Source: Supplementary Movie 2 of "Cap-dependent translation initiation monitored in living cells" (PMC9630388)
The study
The authors put fluorescent tags on translation initiation factors and use live-cell spectroscopy and single-particle tracking to study how these factors move and bind mRNA in cell lines and neurons. eIF4E is the protein that binds the 5' cap of mRNA.

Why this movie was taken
It shows the inactivated condition, for comparison with neurons activated by TTX withdrawal, without or with the mTOR inhibitor torin-1 (other movies). Dissociated primary neurons (rat hippocampal in the matching figure) express Halo-tagged eIF4E and were kept in 1.5 μM tetrodotoxin (TTX, a sodium channel blocker) for 16 h before imaging. One grey-scale panel shows dendrites; bright signal is Halo-eIF4E labelled with the dye JF646, imaged to detect single molecules. The matching figure gives 100 Hz acquisition. The printed clock runs from 00:00:00 to 00:49:55, but its units are not stated and should not be read as hours, minutes and seconds without caution. Many frames are repeats. No scale bar is visible.

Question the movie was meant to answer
How do single eIF4E molecules move in the dendrites of neurons whose activity is blocked?

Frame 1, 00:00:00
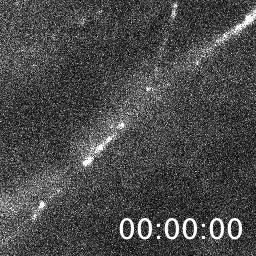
The dendrites here hold a pool of eIF4E, the small protein that grips the 5' cap of mRNA and, with eIF4G and eIF4A, helps bring the ribosome to a message, so that neurons can make protein far from the soma. From other work, eIF4E is shared between competing partners: 4E-BPs block its binding to eIF4G, and mTOR releases that block by phosphorylating them (PMC8558276). A molecule that is free or held by a 4E-BP should diffuse quickly, while one on an mRNA should be slowed by its large cargo. Motion can therefore report binding, and this movie asks how eIF4E moves when TTX has silenced action potentials for 16 h.

At the start, Halo-eIF4E is unevenly distributed along a wide, blurred dendrite, a narrow, sharper line of spots lying over it, and a thinner process that slants toward it. Compact spots, including several near the dendrite's middle and one farther along, are probably single molecules or small clusters lingering on mRNPs. The narrow line may be a separate fine neurite in better focus. Its bright stretches could be many overlapping molecules or fast ones blurred within an exposure. TTX is thus compatible with eIF4E remaining in dendrites, but one frame cannot tell bound from mobile molecules or show whether translation is low.

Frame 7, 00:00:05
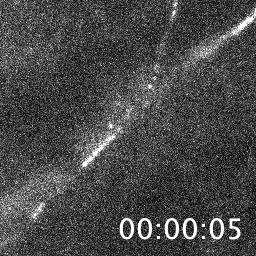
Part of the eIF4E pool rearranges over this short interval while the neuron stays in place, so some of it is probably mobile in the silenced neuron. The separate spots along the bright mid-dendrite stretch have merged into a more even streak, as expected if fast molecules smear along the shaft during an exposure. A fusion of this size (about 60 kDa), if free or held only by a 4E-BP, could move several tenths of a micrometre along the dendrite in 10 ms.

Other eIF4E stays put. The end of the stretch away from the thin process, a site within that process and the distant dendritic site all keep nearly the same brightness and position, although the last changes shape. One compact spot near where the thin process approaches the dendrite also reappears almost where it was. These are candidates for eIF4E slowed by an mRNP, though other molecules could have taken their places. Fresh spots nearby may be arrivals, but blinking or focus changes would look the same, and two frames cannot link identities.

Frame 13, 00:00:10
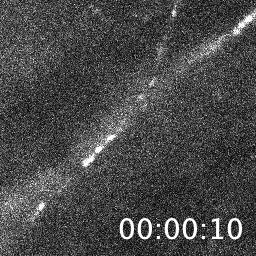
Within the bright mid-dendrite stretch, eIF4E keeps redistributing: the even streak has resolved into at least three compact spots strung along the shaft. The earlier merging now looks like a passing arrangement rather than a trend. Some molecules may have slowed by engaging mRNPs, but chance crowding of diffusing molecules, or fewer fast ones during this exposure, could give the same beads. The stretch itself keeps nearly the same ends, so its limits are more likely set by focus or dendrite geometry than by one cluster of molecules moving.

The compact spot near the approaching thin process has a counterpart slightly displaced and more elongated, while a spot appears farther along the dendrite. This leaves slow eIF4E possible, but weakens the case for one fixed molecule. Spots in the thin process and at the distant dendritic site recur close to their previous positions, making them further candidates for confined or mRNP-associated eIF4E. The silenced dendrite thus probably holds both mobile and slower molecules, in unknown proportions.

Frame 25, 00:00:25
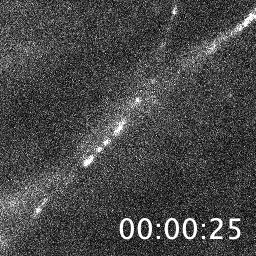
The eIF4E pool in the silenced dendrite keeps reshuffling along the shaft, consistent with mobile molecules passing among a few slower or confined ones. In the mid-dendrite stretch, separate spots blur into a nearly continuous line and then resolve into a new set, now including an elongated patch closer to the thin process. That new patch corrects my view that focus or geometry sets both ends of the stretch: only the end away from the thin process holds, while occupancy at the other varies.

eIF4E is seen at that steady end throughout, and also in the thin process, so these remain the better candidates for mRNP-slowed molecules, although exchange at a favoured or in-focus site would look alike. A compact spot between the stretch and the thin process appears, dims in the next image without disappearing, and is bright again in the same place. One slowed molecule that briefly dims or smears explains this more simply than two separate visits. If each new image is one 10 ms exposure, about 30 ms has passed, too short to infer stable cap binding.

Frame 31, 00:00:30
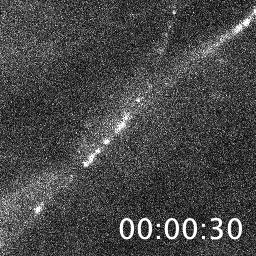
Between these two images some eIF4E holds its place while the rest redistributes, which fits slow and fast molecules sharing the silenced dendrite. The compact spot between the mid-dendrite stretch and the thin process, one spot within the stretch, and the spot in the thin process all recur almost exactly, though the first and last are dimmer. The elongated patch also stays, extending slightly toward the thin process. These eIF4E molecules are probably slowed, perhaps on mRNPs, although if this step is about 10 ms, a free molecule could by chance move less than a spot's width.

The steady end of the stretch now looks less like one held cluster: its bright patch has thinned into a short chain of spots, so molecules there are probably moving or exchanging. The distant dendritic streak, by contrast, contracts to a compact spot at its brighter end, as if a slower molecule remained while a mobile neighbour left, but blinking would look the same.

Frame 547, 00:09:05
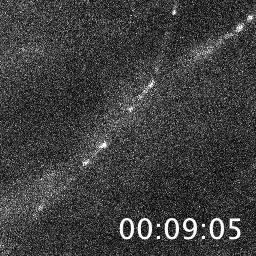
The silenced neuron still holds mobile eIF4E beside a few favoured sites, but fewer labelled molecules are visible. The crowded mid-dendrite stretch has become separated spots and short streaks with dim gaps, and signal along it and its connected processes has fallen by about a quarter. The wide, blurred dendrite has faded by a similar fraction, so photobleaching of JF646 is the likeliest cause and selective departure of eIF4E from the stretch is less likely.

eIF4E has occupied the stretch's steady end and the site in the thin process in every image so far, and the distant site in nearly all. If each new image is 10 ms, about one second has passed, far longer than free diffusion would keep a molecule in one spot. That supports mRNP association or confinement there, though changing spot shapes at the steady end favour local movement or exchange over one rigidly held molecule.

The paths eIF4E has followed also clarify the layout. The distant site, the steady end, the stretch and the thin process lie on one narrow track, so they are probably one fine neurite running over a wider dendrite that continues separately out of focus. A few molecules have also passed along a still finer side process that meets this neurite, or crosses it, close to the steady end.

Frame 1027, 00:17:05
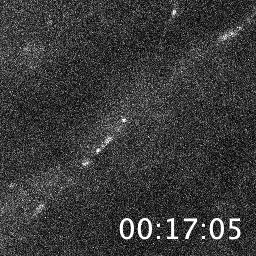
A slow eIF4E spot has settled in the silenced neurite amid faster molecules. It stands out from about 00:13:25 in the part of the stretch nearer the thin process, drifts slightly away from that process, then creeps toward it, never jumping as the molecules around it do. Over the last 30 clock units it hardly moves. If each new image is 10 ms, it has already persisted for about 450 ms, so this is probably eIF4E carried on an mRNP or held by something equally slow. From other work, mRNPs in dendrites alternate between rests and runs (PMC5783941), and a rest with small wandering would look like this.

The steady end behaves differently. Its signal falls to a small fraction of its earlier level around 00:12:30 and has recovered by about 00:14:15, so eIF4E molecules can leave it or go dark and others then occupy it. That supports exchange at a favoured place over one permanently held cluster. The thin-process site and the distant site beyond the steady end stay occupied in nearly every image.

The tract linking the stretch to the thin process has largely emptied, probably by bleaching or departure. TTX has not frozen the pool, but binding partners remain unidentified.

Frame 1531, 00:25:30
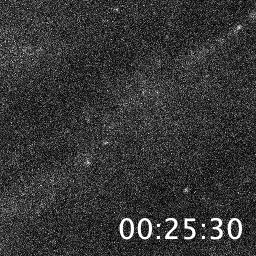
The slow eIF4E of the silenced neuron disappears in abrupt steps while fewer labelled molecules remain overall. The slow spot in the stretch creeps a little farther toward the thin process until about 00:18:35, loses roughly half its brightness by about 00:19:15, then stays in place until it vanishes at 00:22:05. The long-held thin-process site dims and then goes dark between one image and the next at 00:23:50. Such steps are what one or a few held molecules give when each bleaches or lets go, so holding rather than constant exchange probably explains these two. The distant site fades near the same time, but more gradually.

A new slow spot appears elsewhere in the thin process, nearer the stretch, and from about 00:21:40 eIF4E is seen there in most images. The steady end is occupied in almost every image, although its changing shape and brightness suggest several molecules moving or exchanging there.

At the end, eIF4E stays for five images at one point on the fine side process that meets the neurite near the steady end, then is not seen there in the last image, consistent with a short pause, blinking or focus loss. Two isolated spots away from the dendrite last one image each, so they may be fast molecules in other processes or stray dye.

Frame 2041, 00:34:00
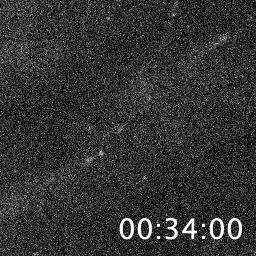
The labelled eIF4E pool in the fine neurite now fluctuates more than it declines, so arriving molecules may be roughly offsetting bleaching. The stretch gains signal around 00:28:20–00:31:20, mostly from spots that move between images, loses most of it by about 00:32, then regains it, while the wide dendrite keeps fading. Mobile eIF4E is therefore probably entering and leaving this segment, though focus changes could contribute. At the steady end, eIF4E is present in nearly all images, sometimes smeared, which supports a favoured place where mRNPs, local crowding or a wider segment slow or collect it.

In the thin process, a slow spot has kept almost the same position since before this interval and still recurs in most of the last seven images, while the site lost earlier lights up only occasionally. If each new image is 10 ms, eIF4E has held there for about a second, far beyond what free diffusion allows. One molecule on an mRNP could explain this, but single images miss the spot often enough that exchange or blinking remains possible.

My remark that isolated spots last only one image was too narrow. eIF4E recurs off the fine neurite for about four images among spots in a line, probably in another fine neurite, and a separate spot persists through the last two.

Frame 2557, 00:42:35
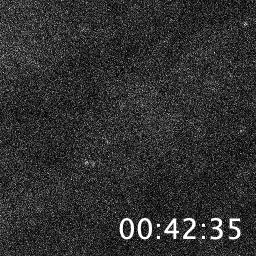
The labelled eIF4E pool has thinned again: the stretch brightens once more around 00:35, then its middle empties by about 00:40, so arrivals no longer keep pace with bleaching. What remains in the stretch gathers mostly at the steady end. The spread of the loss still fits JF646 bleaching, with departure or a small focus change possible.

eIF4E keeps returning to the steady end, dimmer than before but present through the last 30 clock units, where it finally forms a close pair. Two images from the end, a brighter spot also appears just beside it, where the fine side process meets the neurite. That is easier to explain by several molecules moving within or exchanging through a small region than by one rigidly held molecule. Local mRNPs probably slow them, though neurite geometry could also favour collection there.

The slow spot in the thin process fades from its long-held position around 00:36, and a similar faint spot then drifts toward the site lost earlier and part of the way back. If it is the same molecule, its cargo wanders slowly rather than being fixed.

Where the neurite runs from the stretch toward the thin process, eIF4E holds one point for about seven images, then is lost, as a short pause would look. A bright spot off the dendrite lasts one image, so it may be passing eIF4E or stray dye.

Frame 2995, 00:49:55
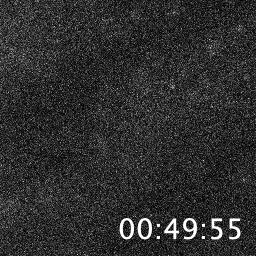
Both kinds of eIF4E movement can now be followed one molecule at a time in the silenced neuron. From 00:42:45 a single spot leaves the junction near the steady end and moves out along the fine side process, advancing in most images until about 00:43:20, where it lingers. Its jumps are several spot-widths long, far larger than those of the slow spots, so this is probably free or 4E-BP-held eIF4E diffusing through a narrow tube that allows movement only along its length. A chance run of outward steps is enough to explain the direction.

Slow or confined eIF4E persists beside this. The steady end stays faintly occupied until about 00:48:40 and then loses its signal, as if its last labelled molecule had bleached or left. In the thin process, a spot returns to the site lost long before and is present in all of the last seven images. A faint slow spot had been drifting along that process, so it may have moved there. Another spot holds one point over the wide dendrite for about the last nine images. Holding position for tens of milliseconds, assuming 10 ms per image, fits slowing by an mRNP, although exchange or a trapped molecule is possible.

TTX has therefore left eIF4E mobility mixed. The dwindling signal prevents an estimate of the bound fraction, and the movie alone cannot show whether mTOR or cap binding sets it.

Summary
EIF4E grips the mRNA 5' cap. Free, or held only by a 4E-BP, it should diffuse fast; on an mRNP it should slow. In this TTX-silenced neuron the labelled pool is dense at clock 00:00:00–00:00:30, and many eIF4E spots merge, split and shift between images while a few stay in place. By 00:09:05 continuous streaks have resolved into separate spots and gaps, as expected if many overlapping molecules made up the streaks and bleaching thinned them. Most of this happens in one fine neurite that includes the stretch and the thin process and runs over a wider, blurred dendrite.

eIF4E occupies the stretch's steady end almost continuously until about 00:48:40, dimming near 00:12:30 and refilling. The thin-process site is held until it goes dark abruptly at 00:23:50. A slow spot within the stretch lasts from about 00:13:25 to 00:22:05, and another in the thin process for much of the rest of the movie. At 00:42:45–00:43:20 a fast molecule instead moves out along a fine side process. Widespread loss fits JF646 bleaching. The movie holds 600 different images, about six seconds at 10 ms each. However, the clock advances five units per image here and one per frame in the companion movies checked, so the true interval may be longer, perhaps 50 ms.

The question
Partly answered. eIF4E mobility in this blocked neuron is mixed: many spots rearrange between successive images, one molecule travels many spot-widths in seven images, and others stay almost in place for tens to hundreds of images. Fast diffusion with slowing or confinement, probably on mRNPs, explains both, and a longer image interval would strengthen the case for holding. In fibroblasts, β-actin mRNAs diffuse at only about 0.1–0.4 µm²/s (PMC4764586), and dendritic mRNPs spend time at rest (PMC5783941), so binding one could slow eIF4E this much. Dense early signal prevents linking most molecules, and sparse late signal leaves few to follow; blinking, bleaching and focus loss also end tracks. Without scale or confirmed time units, the movie gives no reliable diffusion coefficients or bound fraction. It cannot show that TTX or mTOR caused this pattern without a matched analysis of the activated and torin-1 movies.

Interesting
1. Some sites seem to outlast their molecules, while others seem to be the molecules. The steady end dims and refills (around 00:12:30–00:14:15) and lies close to where a side process meets or crosses the neurite, so it may be a branch point, a swelling or an mRNP cluster. The slow spot in the stretch and the thin-process site end in abrupt steps (00:22:05, 00:23:50), as a few held molecules would. High confidence in the recurrence, moderate in the contrast, low in the cause. Test: co-image tagged mRNA and a membrane marker, and compare a cap-binding mutant of eIF4E with Halo alone.

2. The distant site, stretch and thin process form one fine neurite over a wider dendrite. If that neurite is an axon, two compartments are being mixed. High confidence in the path, low in its identity. Test: MAP2 and ankyrin-G staining after imaging, with three-dimensional imaging.

3. The side-process molecule stays compact within images, yet jumps several spot-widths between them (00:42:45–00:43:20). This may mean that exposures are short compared with the interval between images, so per-image speeds need the real interval. Low to moderate confidence. Test: check the acquisition record, and repeat at known intervals with Halo alone as a freely diffusing control.

